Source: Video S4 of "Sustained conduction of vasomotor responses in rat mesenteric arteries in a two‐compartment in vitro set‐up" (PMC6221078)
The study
The authors cannulate and pressurise second- and third-order mesenteric arteries from male Wistar rats in a pressure myograph. A septum with a pinholed latex membrane divides the bath, so each half of the artery can be superfused separately. They ask how vasoactive stimuli given to one half affect the other.

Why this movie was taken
Low-magnification recording (2.5x objective, 7 frames per second at acquisition) lets both halves be watched at once, to check communication along the vessel. It is unlabelled transmitted light in one panel, with no fluorescent marker. The artery runs horizontally through the dark septum region. Vasomotion was induced with noradrenaline in the general protocol; the exact treatment here is unsure (Video S3 would be local 100 mmol/L potassium). Which side is local is not marked. Scale bar 100 µm; no clock.

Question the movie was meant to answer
Does vessel diameter change over time on either side of the septum, and how do the two sides compare in timing?

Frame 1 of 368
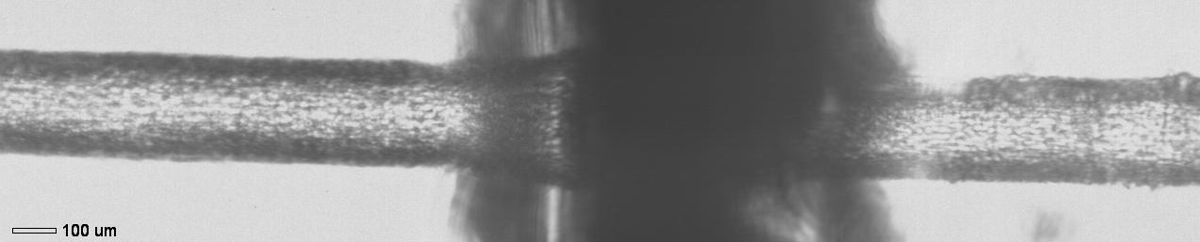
This pressurised rat mesenteric artery is a tube whose diameter is set by smooth muscle cells wrapped around it, outside an internal elastic lamina and an endothelial lining and inside a loose adventitia. Noradrenaline makes the muscle contract by raising its calcium through release from stores and voltage-gated entry. In other work on these arteries, gap junctions among muscle cells, among endothelial cells and between the two layers pass current along the wall, so that calcium oscillations can synchronise into vasomotion, a rhythmic change of diameter. The septum and latex membrane separate the two superfusates but leave the wall continuous, so the experiment asks whether a response on one side reaches the other through the wall, and with what delay.

At this moment the two halves are alike, each roughly 230–240 µm across, with no local constriction on either side. The dark edges are the wall seen side-on, and the lengthwise grain between them probably comes from endothelium and elastic lamina, since muscle cells run around the vessel. The rougher outline on one side is probably residual adventitia. One frame cannot show whether the muscle is relaxed or holding steady tone, nor whether vasomotion is under way; later diameters will be the test.

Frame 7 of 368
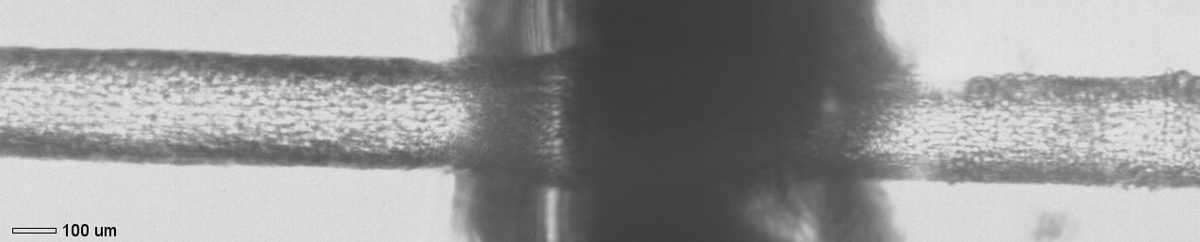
The smooth muscle is letting go on both sides of the septum, so the artery was holding active tone at the start, which settles one question left open by the first note. The half with the smoother outline widens steadily by about 5%. Its two edges move apart, the bright lumen broadens and the wall seen side-on thins slightly, most clearly along one edge, as expected when luminal pressure stretches a relaxing wall of fixed volume. The rougher half also widens, but by only about 3% so far, and its release trails by roughly one frame, near 0.2 s if no frames were skipped.

Underneath, muscle calcium is probably falling, allowing myosin phosphatase to outpace myosin light-chain kinase. Such joint relaxation fits the dilating phase of vasomotion coordinated through gap junctions. However, one widening is not yet a rhythm, and a pressure rise in the shared lumen could also distend both halves, although not by itself explain a delay. A return constriction would favour vasomotion.

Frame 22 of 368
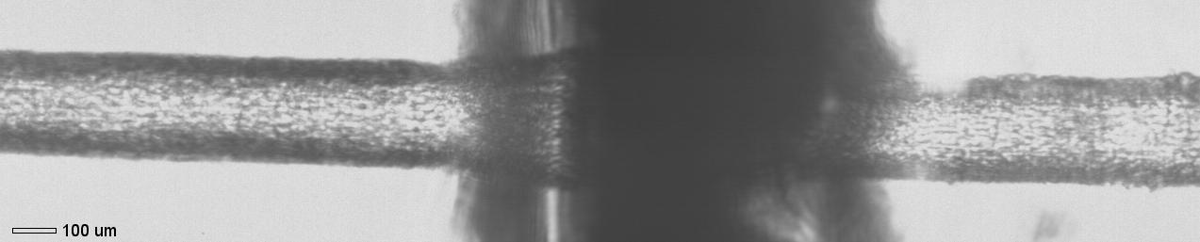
The smooth muscle now contracts again on both sides, the return constriction that the last note said would favour vasomotion. The smoother half first dilates a further 3–4%, peaking around frames 11–12. It then narrows steadily, ending roughly 8% below its peak outer diameter and still closing. Its lumen shrinks proportionally more than its outer diameter because the wall thickens as it shortens around its circumference, most clearly along the lower edge. The rougher half follows: it peaks near frame 13, is halfway closed about 1.5 frames (0.2 s) after its partner, and has narrowed by about 6%.

Muscle calcium is probably rising again, through store release and voltage-gated entry, so myosin light-chain kinase outpaces the phosphatase. A short delay in both release and constriction could be depolarisation travelling through the wall: in rat mesenteric arteries, regenerative depolarisation and constriction spread at about 3 mm/s through muscle gap junctions (PMC6169741), which would cross this septum in some 0.3 s. It could equally be two rhythms that happen to be slightly out of step. If conduction sets it, the delay should stay fixed.

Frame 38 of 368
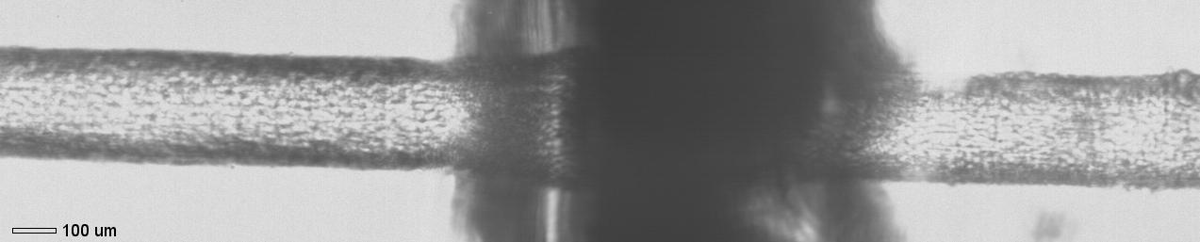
The smooth muscle reaches the end of its contraction and then lets go again, so the artery enters a second dilation, strengthening the case for vasomotion. In the smoother half, little narrowing remains after frame 22. The wall is narrowest around frames 26–27, creeps wider until about frame 33, then widens by roughly 6% by frame 38, mostly in the last few frames. Its lumen broadens and the side-on wall thins. The rougher half opens by about 5% in the same frames, and this time the two halves release within half a frame of each other, so the earlier delay of the rougher half has nearly gone.

The held narrow phase followed by faster release probably reflects calcium staying high enough to keep cross-bridges cycling, then falling across coupled cells as the membrane repolarises. A repeat of dilation, constriction and dilation fits a calcium oscillator. A changing delay is harder to explain by simple conduction from one half to the other, which should take the same time in each cycle.

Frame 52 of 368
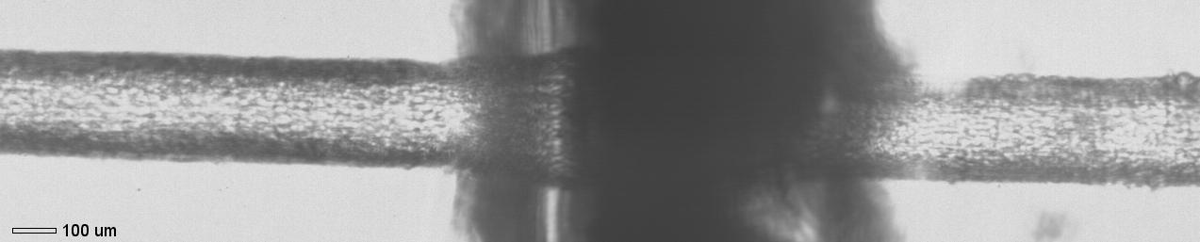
The smooth muscle contracts again, and this second peak followed by constriction makes the change rhythmic, as expected of vasomotion. The smoother half peaks near frame 42, then narrows steadily, losing roughly 8% of its peak outer diameter by frame 52. Its lumen shrinks proportionally more as the side-on wall thickens, and the surface grain crowds into lengthwise streaks, probably because the shortening muscle gathers the elastic lamina and endothelium into folds. The rougher half narrows by about 7% exactly in step, both being halfway closed at about frame 48.

The smoother half's peaks lie 30–31 frames apart, some 4.4 s if every acquired frame was kept; the rougher half's lie about 29 apart, which is how it has caught up. This pace, near 0.23 cycles per second, matches that of agonist-induced vasomotion in rat mesenteric arteries (PMC7418934). Muscle calcium is probably rising in a new cycle on both sides. The present synchrony alone could mean coupling, shared luminal pressure, or two similar rhythms passing through phase.

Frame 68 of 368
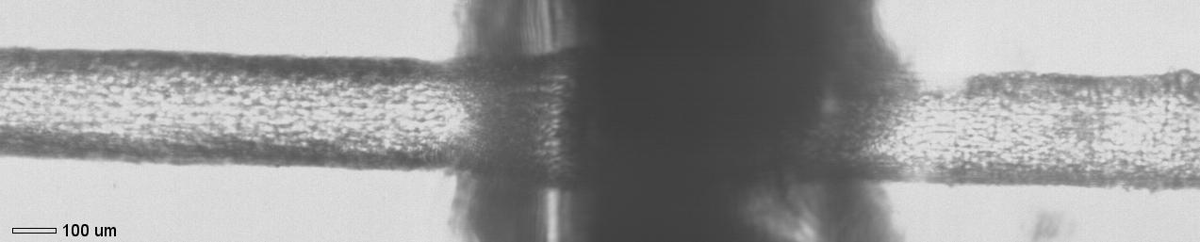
The smooth muscle completes its second constriction and releases again, so the artery repeats the sequence of contraction, held narrowing and faster relaxation expected of vasomotion. The smoother half narrows a further 2% to a minimum around frames 57–60, creeps wider until about frame 65, then opens rapidly. By frame 68 it is roughly 7% wider than its minimum, its lumen has broadened proportionally more, and the stretched side-on wall is thinner. The rougher half now opens slightly first, by a little under one frame (about 0.1 s), so the order seen in the first cycle has reversed.

The release comes about 30 frames after the one near frames 35–38, supporting a regular oscillator. The slow creep probably marks calcium starting to decline while many cross-bridges still hold tension. The quick opening would then follow a coordinated drop across coupled cells, perhaps as repolarisation closes voltage-gated calcium channels. A reversed order is a first sign that the halves keep slightly different rhythms, rather than one half driving the other with a fixed delay.

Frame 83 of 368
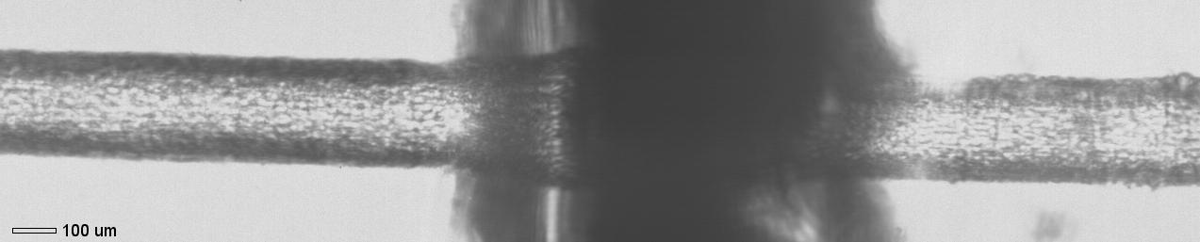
The smooth muscle finishes its third dilation and contracts again, so each half keeps a regular rhythm. The smoother half opens to a peak near frame 73, then narrows by roughly 8% in outer diameter by frame 83. Its lumen loses proportionally more, about a quarter, as the side-on wall thickens. Its peaks near frames 12, 42 and 73 are 30–31 frames apart, as expected if a steady calcium oscillator sets the pace.

The visible millimetre or so of this half narrows almost together. Such local synchrony fits electrical coupling: voltage spreads quickly through gap junctions and opens calcium channels in many cells nearly at once, whereas slow calcium diffusion would probably show a travelling constriction. Across the septum the match is looser. The rougher half peaks near frame 71–72 and is halfway closed about 1.2 frames (0.2 s) earlier than its partner, although it closed later in the first cycle. A single pressure cycle in the shared lumen would not be expected to change the order of the two halves.

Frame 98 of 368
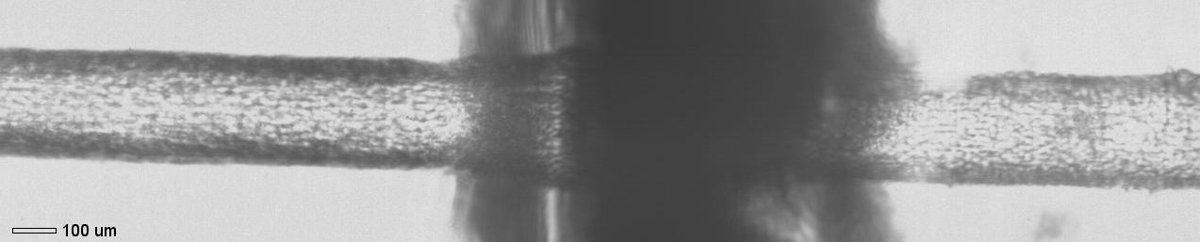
The smooth muscle completes its third constriction, holds that tone, then lets go into a fourth dilation, with the rougher half leading. The smoother half narrows about 2% further to frame 89, creeps back by frame 95, then widens by about 4% by frame 98. Its lumen gains proportionally more, about a sixth, as the side-on wall thins. The rougher half is already further open: it starts earlier, has widened by about 6% since frame 83, and is nearly two frames (0.25 s) ahead at half-release.

Releases near frames 35–38, 65–68 and now 95–98 keep the smoother half's interval, so its oscillator is regular. The plateau probably reflects cross-bridges holding tension while calcium stays high enough. The release would then need calcium to fall together in coupled cells, perhaps as potassium channels repolarise them. The main part of the smoother half's recent openings takes about five frames, some 0.7 s, gradual rather than stepped. With the growing lead, this argues against a pressure step in the shared lumen as the cause.

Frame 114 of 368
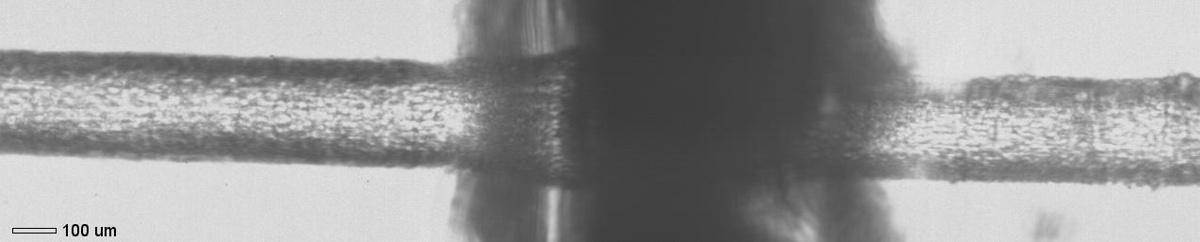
The smooth muscle completes its fourth dilation and begins another constriction, each half still on its own schedule. The smoother half opens about 5% further to a peak near frame 103, again some 30 frames after the last, changes little until 106, then narrows by about 7% by frame 114. Its lumen loses roughly a quarter as the side-on wall thickens, and the grain crowds into lengthwise streaks. Muscle calcium is probably rising again, with myosin phosphorylation building force over the second or so this constriction takes, if no frames were skipped.

The rougher half peaks about a frame earlier and has already lost nearly 3% by frame 106. It is halfway closed about two frames (0.3 s) before its partner and narrows by about 8% in all. Taken alone, that delay across about 1 mm of septum would suit electrical conduction, but it was of opposite sign in the first cycle and has grown since. A fixed conduction time cannot do that, nor can one pressure cycle acting on both halves.

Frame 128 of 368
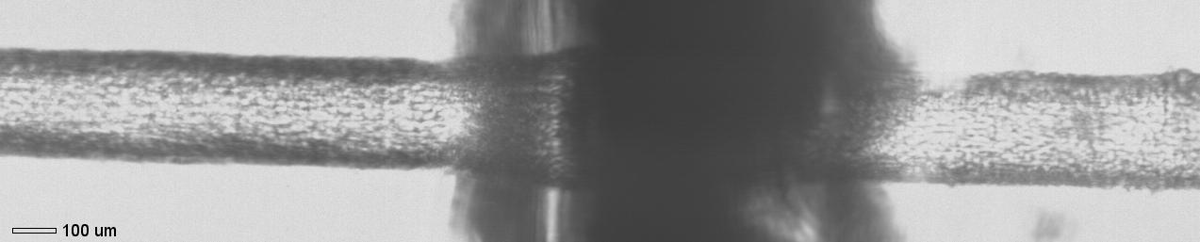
The smooth muscle holds its fourth constriction and then releases into a fifth dilation, the rougher half first. In that half, outer diameter stays within about 1% of its frame 114 value until about frame 122. It then opens to roughly 6–7% above its narrow phase by 128. The lumen gains about a third as the side-on wall thins and the lengthwise streaks spread apart, as expected when pressure stretches relaxing muscle.

The smoother half is only about half-open at frame 128, roughly 5% above its narrowest, and trails by about 2.5 frames (0.35 s). The rougher half's opening spreads over about five to seven frames, 0.7–1 s if none were skipped, which is gradual enough for calcium to fall across coupled cells while phosphatase removes tension. Because its lead has grown with each of the last several cycles, the rougher half probably cycles slightly faster than its partner. The two would then behave as separate oscillators, each well coupled internally but not locked to the other through the wall under the septum.

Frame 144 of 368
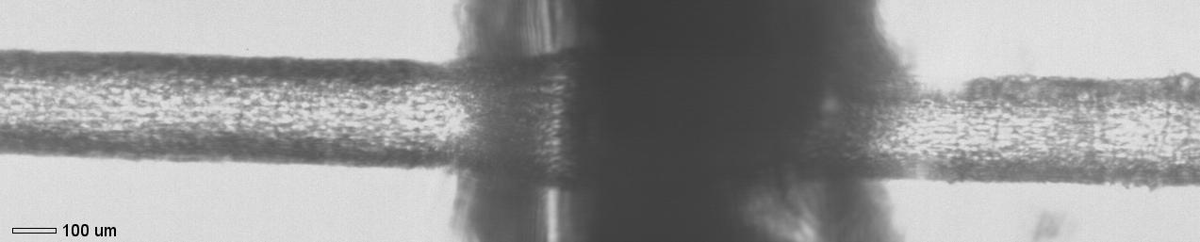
The smooth muscle completes its fifth dilation and turns into another constriction, keeping both the pace and the depth of earlier cycles. The smoother half opens about 5% further to a peak near frames 133–134, some 30 frames after the last, changes little until 136, then narrows by about 7% by frame 144. Its lumen loses roughly a quarter as the side-on wall thickens. The slow start probably reflects calcium rising before enough myosin is phosphorylated to shorten the wall against pressure.

The rougher half peaks near frame 131 and turns first. It is halfway closed about three frames (0.4 s) ahead and reaches its narrow hold by about 143 while its partner is still closing. Neither half shows sustained constriction or loses its rhythm. When one side receives 100 mmol/L potassium in this set-up, that side closes to roughly half its width and stays closed while the other does not follow, so no such stimulus is evident here. Each half seems to keep its own stable oscillator.

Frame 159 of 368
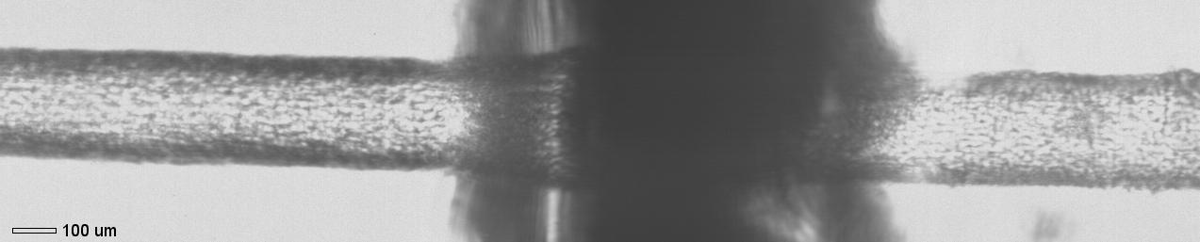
The smooth muscle keeps its tone through the end of the fifth constriction, then releases into a sixth dilation, again led by the rougher half. That half stays within about 1% of its narrow diameter until about frame 151, creeps open by 153–154, then widens quickly to end about 7–8% wider by 159, close to its peak. Its lumen gains more than a third as the side-on wall thins and the crowded streaks spread apart. The smoother half begins nearly three frames later and is about 5–6% open by 159, so at half-release it trails by about three frames (0.45 s).

In other work, calcium-activated chloride channels are implicated in vasomotion (PMC8637852): calcium released from stores would open them and depolarise coupled muscle cells. Voltage-gated calcium entry then synchronises the cells, until repolarisation and calcium removal end the cycle. The release here is probably that last step, with cross-bridges prolonging the hold. The rougher half's lead is now about a tenth of a cycle and has built up gradually, so it reflects a slightly faster rhythm rather than a signal sent across the septum each cycle.

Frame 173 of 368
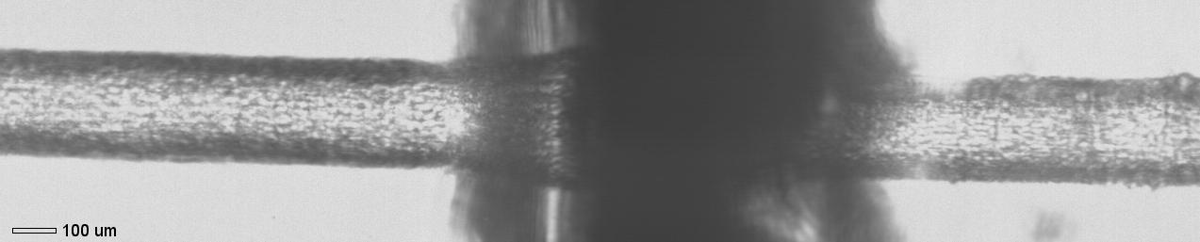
The smooth muscle completes its sixth dilation and contracts again, with little sign of either rhythm fading, but the two halves are now plainly out of step. The rougher half peaks near frame 160 and is already narrowing when the smoother half reaches its own peak near frames 164–165. The smoother half narrows fastest between about 169 and 171 and ends about 7% below peak, its lumen losing roughly a quarter as the side-on wall thickens. The rougher half is halfway closed four frames earlier, nearly 0.6 s, and is back at its narrow diameter by 173.

Small features in the wall draw together around the circumference but barely shift lengthwise, as expected when circularly arranged muscle shortens in a vessel tied at both ends. Six peaks average about 30.5 frames apart in the smoother half and 29.5 in the rougher, a 3% difference in pace that accounts for the drift. If flow were present, a lumen loss this size would more than double local resistance. A pressure cycle shared by both halves cannot alone produce two periods, so the oscillators are probably in the wall.

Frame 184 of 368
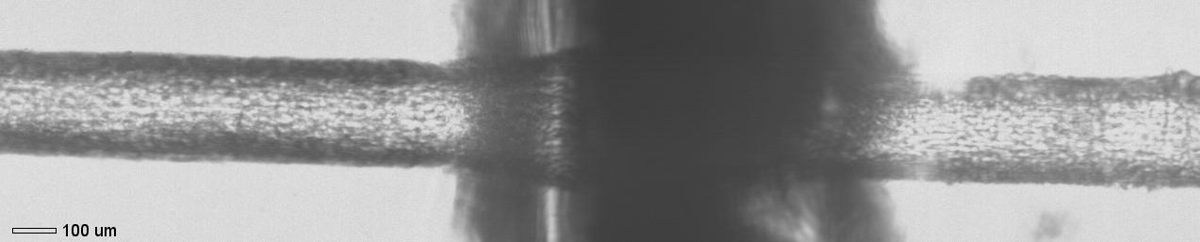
The smooth muscle of the smoother half finishes its sixth constriction and holds tone, while the rougher half is already letting go. The smoother half narrows another 2% by about frame 177, then stays within about 1% through frame 184, its side-on wall keeping its thickness. The rougher half, narrow since about frame 173, begins to creep open near frame 180 and is over 3% wider by 184. Its lumen gains nearly a fifth and its side-on wall thins, so a seventh dilation has started on that side alone.

The two halves are therefore in different phases, one holding and one relaxing, a contrast absent in the second cycle when they moved together. Muscle force in the holding half is probably balancing luminal pressure while cross-bridges cycle, even if calcium has begun to fall. In its partner, repolarisation has probably already closed calcium channels. Luminal pressure common to both halves would not release only one of them. The wall under the septum evidently does not force the slower half to follow at once, although weak coupling remains possible.

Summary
Smooth muscle around this pressurised artery holds tone and relaxes rhythmically, as expected of vasomotion. The file holds 184 distinct frames, about 26 s at 7 frames per second if none were skipped; frames 185–368 replay frames 1–184. The smoother half peaks near frames 12, 42, 73, 103, 134 and 164, about 30.5 frames (4.4 s) apart. The rougher half peaks near 13, 42, 72, 102, 131 and 160, about 29.5 frames (4.2 s) apart. Each cycle has a constriction of about 9% and 8% in outer diameter respectively, a hold near the narrowest diameter, and a quick release. The wall thickens and the lumen loses about a third of its diameter at full constriction.

Calcium is not imaged. In other work, store release and voltage-gated entry raise calcium, gap junctions synchronise it along the wall, and agonist-induced vasomotion in rat mesenteric arteries runs at about 0.23 cycles per second (PMC7418934), as here. Myosin phosphorylation and dephosphorylation probably set the force.

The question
Yes, diameter changes rhythmically on both sides, but the two sides do not keep fixed timing. The rougher half trails by 1–2 frames in the first cycle (0.2–0.3 s), moves in step in the second, then leads by about 1, 2, 3 and finally 3–4 frames (up to 0.6 s). By frame 184 it is dilating while the smoother half still holds. A fixed conduction delay or one pressure cycle in the shared lumen would not reverse the order, so neither alone explains the timing. The halves behave as two oscillators differing by about 3% in pace, not rigidly locked across the septum. Weak coupling is not excluded, and similar treatment on both sides could give similar rates. The movie does not mark which half was treated locally. No sustained one-sided potassium constriction appears.

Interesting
1. The drift may not be entirely free. The rougher half's lead at release grows by smaller steps each cycle, though its lead at constriction does not clearly do so. The smoother half's end nearest the septum releases over a frame after the rest in the first cycle and together with it by the fifth, as if pulled toward the rougher half's timing. Confidence is low. A recording of several minutes, before and after blocking gap junctions at the septum, would tell free drift from weak pulling.

2. The muscle stays near full constriction about twice as long as near peak dilation (about 11 frames against 5–6). Cross-bridges may outlast the calcium signal. I am fairly sure of the shape, not the cause. Simultaneous calcium and diameter recordings would separate slow cross-bridges from sustained calcium.

3. The wall grain crowds into lengthwise streaks during constriction and spreads on release. Endothelium and elastic lamina probably fold each cycle, which might alter endothelial contacts with muscle. Confidence is moderate for the crowding, low for its effect. Confocal imaging of labelled elastin and endothelium, with conduction measured at both phases, would test it.

